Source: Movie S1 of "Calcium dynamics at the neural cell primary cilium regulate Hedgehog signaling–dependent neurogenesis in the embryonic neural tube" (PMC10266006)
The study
The authors use Xenopus laevis embryos and dissociated neural plate or neural tube cell cultures to study calcium at the neural cell primary cilium, its relation to Sonic hedgehog signalling, and neurogenesis.

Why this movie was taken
It goes with the recordings that follow cilium and cell body together. Cultured cells co-express a cilium-targeted ratiometric sensor, 5HT6-mCherry-GCaMP6s, and untargeted cytosolic GCaMP6s, both from injected mRNA. Red is mCherry, which marks the primary cilium and does not report calcium; green is GCaMP6s, brighter when calcium rises, in cilium or cytoplasm. Single panel, live confocal imaging, 201 frames. Cilium recordings in the paper were taken at 3.3 to 5 Hz over 10 min; the frame interval of this file is not given, and no clock or scale bar is visible in the two frames seen. The file has no descriptive caption, so the embryo stage, and whether the Smoothened agonist SAG was added, are unsure.

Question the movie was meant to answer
How does calcium signal in the primary cilium compare, in time and place, with that in the cell body?

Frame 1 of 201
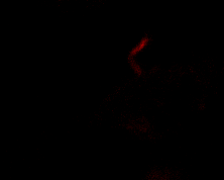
A Xenopus neural cell extends a single primary cilium, a thin membrane-covered antenna, from its cell body. In vertebrate cells generally, Sonic hedgehog is sensed here: ligand binding to Patched lets Smoothened accumulate in the cilium and changes Gli processing. The ciliary membrane has its own channels and receptors, and a transition zone at the base restricts exchange of membrane proteins. Small ions such as calcium can still pass through the base, so ciliary calcium could arise locally through ciliary channels or spread in from the cytoplasm, and could equally leak out. Recording both compartments tests which one rises first, and whether either can rise alone.

This file carries only the mCherry half of the recording, so it shows where the cilium is but cannot report calcium. mCherry marks a bent cilium whose base meets the edge of a cell body, itself faintly outlined by what is probably sensor still in the secretory pathway or at the plasma membrane. The companion GCaMP6s movie (Movie S2) shows the same cell: cytosolic sensor fills a plump cell body that tapers into one long process, while the cilium is dim. That does not make the cilium calcium-poor, because the compartments hold different amounts of sensor; in other primary cilia resting calcium is estimated at about seven times the cytoplasmic level (PMC12582428). mCherry is stronger in the distal half, probably because that part lies better in focus.

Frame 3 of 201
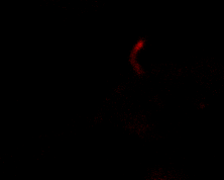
The cilium flexes while its base stays anchored at the cell edge. The sharp mid-shaft bend relaxes into a smoother arc and the tip swings a little back over the shaft, with the change progressing in the same direction across consecutive frames. Microtubule doublets give a primary cilium enough stiffness to hold a curve but leave it compliant. Fluid movement, thermal forces or forces from the cell cortex at its base could therefore bend it, and these frames do not separate those causes or rule out active bending. The mCherry signal gathers nearer the tip as the visible cilium shortens by about a seventh. The plane of focus is probably shifting or the distal part tilting, since mCherry over a neighbouring cell fades and the cell's long process begins to appear.

In the companion GCaMP6s movie the cilium stays dim through this bend, with no step in GCaMP6s relative to mCherry. In other cells the answer varies: forced bending of left-right organiser cilia does evoke ciliary calcium (PMC7614964). Two frames are too few to test it here.

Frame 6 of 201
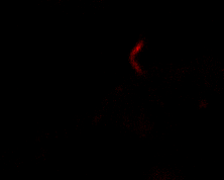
The cilium keeps rocking about its anchored base without settling into a new posture: its shaft alternates between a smooth arc and a sharper mid-shaft bend, ending more bent than it began. This reversal corrects my earlier reading of a steady relaxation in one direction. Small back-and-forth flexing fits a compliant axoneme buffeted by thermal or fluid forces, or by cortical forces at its base, and shows no regular beat of the kind motile cilia make.

The strongest mCherry signal shifts from near the tip a short way down the distal shaft, while the tip dims. The likeliest cause is the tip leaving the focal plane. Retrograde movement of a sensor-rich patch is possible, but in other cilia the receptors SSTR3 and Smoothened move mostly by diffusion (PMC3736543), and a few frames cannot decide.

In the companion GCaMP6s movie neither cilium nor cell body makes a clear rise during these flexes, so there is no event yet to order between the compartments.

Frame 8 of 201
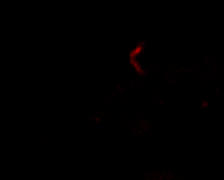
The cilium keeps flexing about its fixed base, and most of the bending now falls in its outer half. The proximal shaft straightens while the smooth arc tightens into a sharper elbow, and the distal segment leans over slightly. A base held by its basal body and a free, thinner tip would give this pattern: in primary cilia of other cells, microtubule doublets often end before the tip, so the distal axoneme is probably more compliant. With so few frames, a change in how the cilium tilts through the focal plane could produce much of the same apparent elbow.

The mCherry-rich patch moves a little further toward the base, but the visible tip retreats by about as much, so the patch keeps its distance from the tip. That gives no support to retrograde transport along the membrane. The tip is probably slipping out of focus as the plane settles, because the mCherry spot at the far edge of the cell body sharpens over the same opening frames.

The companion GCaMP6s movie shows no abrupt rise in cilium or cell body. The cilium's slight gain relative to mCherry comes with the focus change and is not a safe calcium signal.

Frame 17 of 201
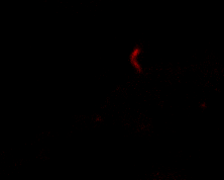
The cilium flexes reversibly: its distal half straightens away from the elbow, folds back into a sharp mid-shaft bend, then opens again into a shallower arc by the end of the interval. A faint mCherry spot at the far edge of the cell body, probably sensor in a vesicle or other membrane compartment, barely moves, so the cilium is bending rather than the whole cell sliding sideways. The visible shaft also keeps shortening and ends nearly two fifths shorter than at the start of the movie. The shortening does not reverse with the bend, so posture alone does not explain it. A settling focal plane probably does: mCherry over a neighbouring cell fades, while spots and the long process of this cell come into view. Rapid disassembly is much less likely.

The bend now spreads over mid-shaft, which weakens my earlier suggestion that a softer distal axoneme localises it. The irregular timing still favours passive flexing.

In the companion GCaMP6s movie the cilium stays dim and the cell body drifts up only slightly, so these bends come with no calcium event in either.

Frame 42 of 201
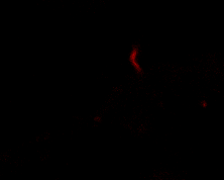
The cell body now carries a calcium wave that the cilium does not share. In the companion GCaMP6s movie the cell body and especially its long process brighten to a peak around frame 24, about a fifth above the start for the whole cell, then fall below the starting level by frame 42. GCaMP6s relative to mCherry in the cilium changes by less than a fifth, so little of this cytosolic rise passes the ciliary base or reaches the sensor there.

The cilium's outer half does most of the moving while the inner half keeps nearly the same angle to the cell. The outer half first stands nearly upright, leans over abruptly for a frame or two, settles into a moderate bend, makes its tightest fold near frame 35, then swings back upright. This partly restores my earlier idea that the distal axoneme is more compliant, since a cilium pivoting mainly at its anchor should carry the inner half with it. The irregular swings still fit passive bending, and neither fold brings a ciliary calcium step.

Two mCherry spots, one at the neck of the process and one at the far edge of the cell body, stay in place; the latter jitters and changes shape, as a tethered vesicle might.

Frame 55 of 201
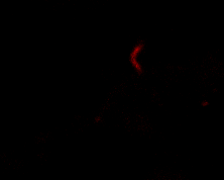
The cell body makes a second, smaller calcium rise while the cilium again stays flat. In the companion GCaMP6s movie the cytoplasm, most strongly the long process, climbs by about a fifth from its low near frame 49 and is still near its peak at the end of the interval, whereas GCaMP6s relative to mCherry in the cilium does not follow. Cytosolic rises of this size therefore do not visibly fill the cilium.

The cilium keeps flexing without a regular beat. Its outer half leans over briefly, swings back more upright, then folds again at mid-shaft late in the interval, while the inner half holds nearly the same angle to the cell. The same bend returning at mid-shaft supports a stiffer or better-anchored inner half, though passive forces still explain the motion.

As the outer half leans over for the second time, more of it becomes visible and mCherry spreads more evenly from near the base to the outer shaft. Recovery of length and signal within a few frames fits the distal part tilting back into focus, which weakens the idea of a sensor-rich patch travelling along the membrane. The fold itself brings no ciliary calcium step.

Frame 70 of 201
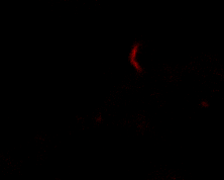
The cilium produces its own calcium transient, and it starts far from the cell. In the companion GCaMP6s movie the outer part of the cilium brightens at frame 62 and peaks at 63-64, when GCaMP6s relative to mCherry averages about twice its previous level along the shaft. The third nearest the tip more than quintuples while the third nearest the base rises only slightly. The cell body is unchanged at frame 60, begins to climb at 62-63, and peaks around frame 70 as the ciliary signal decays. An influx spreading in from the cytoplasm should light the base first, so this calcium probably entered through channels in the distal ciliary membrane. The later cytosolic rise might be fed or triggered by it, but the cell body has also risen without the cilium, so one coincidence cannot show that.

mCherry shows the cilium moderately bent at onset, with no unusual swing, so bending is not an obvious trigger. Its outer half later makes a sharper mid-shaft fold and reopens within a single frame, while the inner half holds nearly the same angle to the cell. It has curved only to one side, which suggests a built-in or mechanically held curvature.

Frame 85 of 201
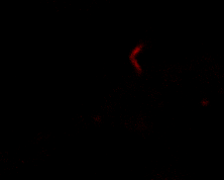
Both compartments return toward rest, and then the cilium alone begins to rise again. In the companion GCaMP6s movie the cell body stays high for a few frames and then falls by about a third, while the cilium finishes decaying from its own transient. In the last frame GCaMP6s relative to mCherry steps up in the cilium, with the cell body still falling, so cytosolic calcium is not driving that start.

The cilium meanwhile folds steadily toward the side it already curves to. Its outer half first tips upright, then leans over through successive frames until mid-shaft forms a sharp elbow, while the inner half shifts only slightly. This slow, one-way fold could be an elastic axoneme returning through viscous fluid to a curved resting shape, or a sustained push from flow or pull from the cortex; active bending is not excluded. The fold precedes the ciliary rise, so a delayed mechanical trigger is possible: forced bending of left-right organiser cilia evokes calcium only after several seconds (PMC7614964). Similar folds earlier brought no such step.

When the outer half is upright, the cilium looks shortest and mCherry is concentrated just beyond the bend; tilting along the optical axis probably explains both.

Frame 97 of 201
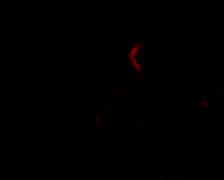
The cilium fires the largest calcium transient so far, and the cell body does not join it. In the companion GCaMP6s movie GCaMP6s relative to mCherry jumps about fivefold, mostly within one frame, and the whole shaft lights almost together. It peaks at frames 88-89 and falls halfway back about five frames later. Over the rise and early decay the cytoplasm keeps falling, even next to the ciliary base, and turns upward only at about frame 94. Steady mCherry rules out focus as the cause. The cilium has therefore raised calcium alone, most simply through channels in its own membrane. So small a volume could leak calcium into the cell without a visible rise; the later cytosolic upturn may be linked or may be the cell's own rhythm.

The cilium meanwhile rests in its curved posture. After the slow fold it does not swing upright again: the sharp elbow loosens into a rounder mid-shaft arc, and the bend then varies only slightly. Staying there fits an axoneme settling back to a curved resting shape, or one held bent by a steady load. The onset has no sudden movement to match it. The dim tip fades in and out, as expected at the edge of focus.

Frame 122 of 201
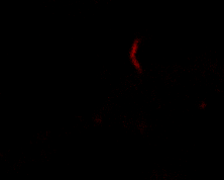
Cytosol and cilium now move in opposite directions. In the companion GCaMP6s movie the cell body climbs to a peak near frame 102, about two fifths above its level just before it turned upward, while the ciliary transient simply decays to near its starting level. Near frame 120 the cytoplasm beneath the cilium brightens again, by about two fifths, yet the cilium keeps falling. Calcium beside the base therefore does not visibly enter, which fits restricted exchange, or a rise too small to register.

The cilium leaves the curved posture it had been holding and opens again. Its outer half first straightens into an arm that meets the inner half at a sharp mid-shaft elbow, then swings more upright, leans back briefly, and ends in a shallow arc. The pause in the last interval was therefore temporary, which weakens my suggestion of a steady load pinning the cilium there. An elastic, curved axoneme jostled by fluid or cortical forces still fits, since it has stayed bent to the same side.

Unlike in earlier openings, the shaft does not look shorter when upright, and mCherry ends spread fairly evenly along it, probably because this swing stays closer to the focal plane.

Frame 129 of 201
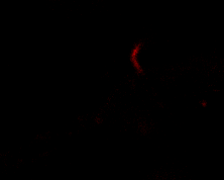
The cilium settles back from its shallow opening into a moderate mid-shaft bend and then only fluctuates around it. Most of the return occurs within the first frame as the outer half leans over. After that the bend alternates between a rounded arc and a sharper elbow, while the inner half keeps nearly the same angle to the cell. This return supports a curved resting shape with elastic recoil, although a renewed push from fluid or the cortex could look the same.

mCherry again becomes strongest just beyond the bend, with a dim tip past it. It recurs in the same place as the cilium folds, so the likely cause is the shaft there lying better in focus or tilting along the optical axis. A stable local enrichment of sensor remains possible, but there is no sign of a travelling patch.

In the companion GCaMP6s movie the local cytosolic brightening beneath the cilium fades by about a quarter, and the cilium stays close to rest. The return to the bent shape brings no ciliary calcium step.

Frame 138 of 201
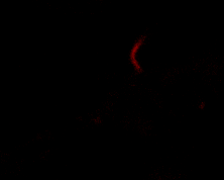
The cilium makes one brief swing toward upright, recoils within about a frame or two, and then settles into a smooth, evenly curved arc. The quick return toward the same side again fits an elastic, curved axoneme, although fluid or cortical forces could also drive it. During the recoil the bend is sharp at mid-shaft, but by the end it is spread along much of the shaft. The recurrent elbow is therefore unlikely to be a fixed kink or hinge in the axoneme, and tilt may have exaggerated it in projection.

The cilium ends looking longer, with mCherry more even along the shaft and a faint tip visible farther out. The distal part has probably tilted back into focus; the change is too quick and too similar to earlier reversals to suggest growth. More even mCherry also weakens the idea of a stable sensor-rich patch just beyond the bend.

In the companion GCaMP6s movie both compartments are quiet: the cell body sits near the lowest level seen so far and the cilium is flat. This swing brings no calcium response in either.

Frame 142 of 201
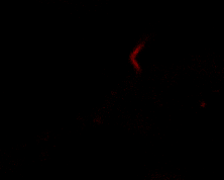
The cilium folds again, and its smooth arc sharpens into a mid-shaft elbow. The outer half first tips slightly upright, then leans over across the last two frames, while the inner half keeps nearly the same angle to the cell. A uniform rod clamped at its base and pushed along its length would bend most near the anchor. Repeated folding at mid-shaft therefore suggests that the axoneme is softer, or has more built-in curvature, there. The preceding smooth arc still argues against a permanent kink, but my last note should not have dismissed a flexible, hinge-like region.

mCherry is no brighter at the elbow than in the arms beside it, so membrane stacked by tilt does not obviously create the elbow, though projection could still exaggerate it. The tip remains dim, and the vesicle-like spot at the far edge of the cell body only jitters.

In the companion GCaMP6s movie the cilium stays at rest and the cell body changes little, so this fold, as sharp as several others, does not set off a ciliary transient.

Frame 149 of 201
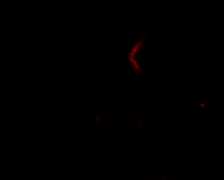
The cilium largely holds its folded posture, and its outer half creeps back toward upright by only a small amount. The fold is widest in the first frames, when the outer half leans furthest over and its dim tip shows farthest out. The mid-shaft bend then opens slightly, while the inner half keeps almost the same angle to the cell. This partial opening contrasts with the quick recoils seen earlier and fits an elastic, curved axoneme fluctuating close to its resting shape. A weak fluid or cortical force would look similar.

The bend remains at mid-shaft, which is consistent with a more compliant or more curved region there but does not separate those two options. The mCherry signal varies along both arms no more than it does between neighbouring frames, so there is no sign of sensor transport, and the vesicle-like spots only jitter.

In the companion GCaMP6s movie the cilium stays at rest while the fold is held, so sustained bending alone does not raise its calcium here. The cell body begins a slow climb over the last few frames, again without the cilium.

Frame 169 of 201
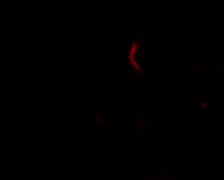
The cell launches its strongest regional calcium rise, and the cilium ignores it. In the companion GCaMP6s movie the cytoplasm along the cilium-bearing edge nearly doubles between frames 154 and 165, and a lobe at the far end of the cell more than doubles, while the centre of the cell body gains only about a tenth. mCherry in the same regions is steady, so thickness or focus does not explain it. The rise hugs the cell margin, so calcium may be entering there across the plasma membrane. Yet GCaMP6s relative to mCherry in the cilium stays flat although its base sits in this bright rim: the base probably limits inflow, or the ciliary rise is too small to register.

The cilium holds its fold for most of this interval, with a brief loosening near frame 158, then its outer half swings toward upright within the last few frames. The fold first deepens, partly because the inner half leans further from its base. A slow hold followed by a faster release fits an elastic, curved axoneme displaced by a thermal, fluid or cortical force, or release from a temporary load. The sharp elbow gives way to a smooth arc, again arguing against a permanent kink. Neither hold nor release brings a ciliary calcium step.

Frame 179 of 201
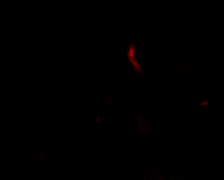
The cilium makes one more fold and release, again without a regular beat. Its smooth arc tightens into a mid-shaft elbow as the outer half leans over, and that half then swings back past its starting angle to stand nearly upright, while the inner half changes angle much less. The release takes a little longer than the fold, unlike the slow hold and quick release before it. That variability favours irregular fluid, thermal or cortical forces acting on a compliant axoneme over a stereotyped active stroke.

As the outer half stands up, mCherry becomes strongest just beyond the bend. Tilt along the optical axis probably stacks sensor-bearing membrane there, as in earlier upright swings; sensor redistribution is possible but less likely. The vesicle-like spot at the far edge of the cell body stretches sideways but stays local, so it is probably still confined.

In the companion GCaMP6s movie the rim of cytoplasm beside the cilium and the far lobe stay bright, well above their earlier level, while the cilium remains at rest. Cytosolic calcium held high next to the base for this long still does not visibly fill the cilium, which supports a base that limits inflow or fast clearance inside.

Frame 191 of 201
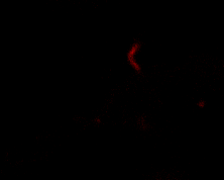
The cilium leaves its upright position and returns to the familiar mid-shaft fold in two steps. Its outer half leans over slightly within a frame, hovers there with a small drift back toward upright for about seven frames, then leans further over the last few until the elbow is sharp, while the base and inner half hold nearly the same angle. An interrupted return fits an elastic, curved axoneme buffeted by irregular fluid, thermal or cortical forces better than one smooth active stroke.

mCherry, concentrated just beyond the bend when the cilium stood upright, becomes more even along both arms as it folds, and a faint tip shows farther out. The signal shifts back and forth with posture, again favouring tilt over sensor transport. The elongated spot at the far edge of the cell body turns and becomes compact while staying local, as a confined, tube-like membrane compartment might if it rotated.

In the companion GCaMP6s movie the bright rim and far lobe fade by roughly a third to a half as the cell clears its calcium. The cilium stays flat through this fall as it did through the rise, so the two compartments again behave separately.

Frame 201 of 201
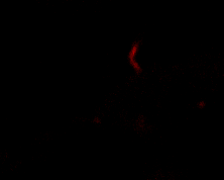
The cilium ends flexing around a curved shape with its base anchored. Its outer half opens slightly toward upright, leans back into the fold over about four frames, then opens again by the end, while the inner half changes angle much less. These small, reversible swings fit a compliant, curved axoneme moved by thermal, fluid or cortical forces. The mCherry-marked cilium keeps about the same visible length across the interval, and the vesicle-like spots stay local.

In the companion GCaMP6s movie both compartments close at rest: the cell body returns to low levels after its last rise, and the cilium is flat, as it has been since its large transient decayed. Seen over the whole recording, the cilium raised calcium twice, once from its outer part and once along its whole length, and in neither case did the cell body lead. The cell body rose several times with no matching ciliary transient. The cilium therefore signals as a compartment of its own in this cell. One cell without a perturbation cannot say which channel opens, or whether ciliary calcium triggers any of the cytosolic rises that followed.

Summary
A neural cell's primary cilium is a microtubule-supported antenna whose membrane carries receptors and channels. Its base limits protein exchange, but calcium can pass, so ciliary calcium could arise locally or spread from the cell body.

This file holds only the mCherry half of the recording. It shows that the cilium flexed irregularly about an anchored base for all 201 frames, always curved to the same side. Its outer half moved most: more upright at 42, folded at 149 and partly open at 201. This fits a compliant, curved axoneme pushed by thermal, fluid or cortical forces; active bending is not excluded. The visible cilium lost nearly two fifths of its length over frames 1–17 as the focal plane settled, then regained most of it by frame 152, so tilt and focus, not disassembly, are the likely cause. The companion GCaMP6s movie (Movie S2) shows the same cell, with cilium shapes matching to within about a frame, and supplies the calcium. The movie lasts 40–60 s if every frame of a 3.3–5 Hz recording was kept, longer if frames were skipped.

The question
This file alone cannot answer it, because it contains no GCaMP6s signal; paired with Movie S2, the answer is that cilium and cell body signal largely independently. The cilium made two transients. The first began in its outer part at frame 62 and about doubled GCaMP6s relative to mCherry, while the base barely changed; the cell body started to rise at about the same time or a frame later and peaked near frame 70. The second lit the whole cilium about fivefold at frames 85–89 while the cytoplasm was still falling; the cell body turned upward only at about frame 94. The cell body rose near frames 24, 55, 70, 102 and 160, and three of these (24, 55, 160) had no ciliary transient before or during them. A cytosolic rise therefore does not drive the ciliary ones. Each ciliary transient preceded or accompanied a cytosolic rise, but two events in one spontaneously active cell cannot show that the cilium triggers the cell.

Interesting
1. The first ciliary transient starts in the outer part (frames 62–64). Channels may be concentrated or first opened there. I am fairly sure of the place and unsure of the channel. Faster imaging, with knockdown of candidate ciliary channels, would test it.

2. Cytosolic calcium beside the ciliary base nearly doubled at frames 154–165 and the cilium did not follow. In motile cilia, calcium released at the base spreads to the tip within about 0.6 s (PMC4714969). Here the base may restrict inflow, ciliary calcium may be cleared quickly, or the rise may be too small for this sensor. Uncaging calcium at the base would separate these.

3. Bending does not reliably trigger ciliary calcium. Folds at frames 35, 143, 150 and 160 brought none, and the first transient began without an unusual swing. The large transient did follow a slow fold, and forced bending of left-right organiser cilia evokes calcium after several seconds (PMC7614964), so a delayed response remains possible. Optical-trap bending of this cilium would test it.

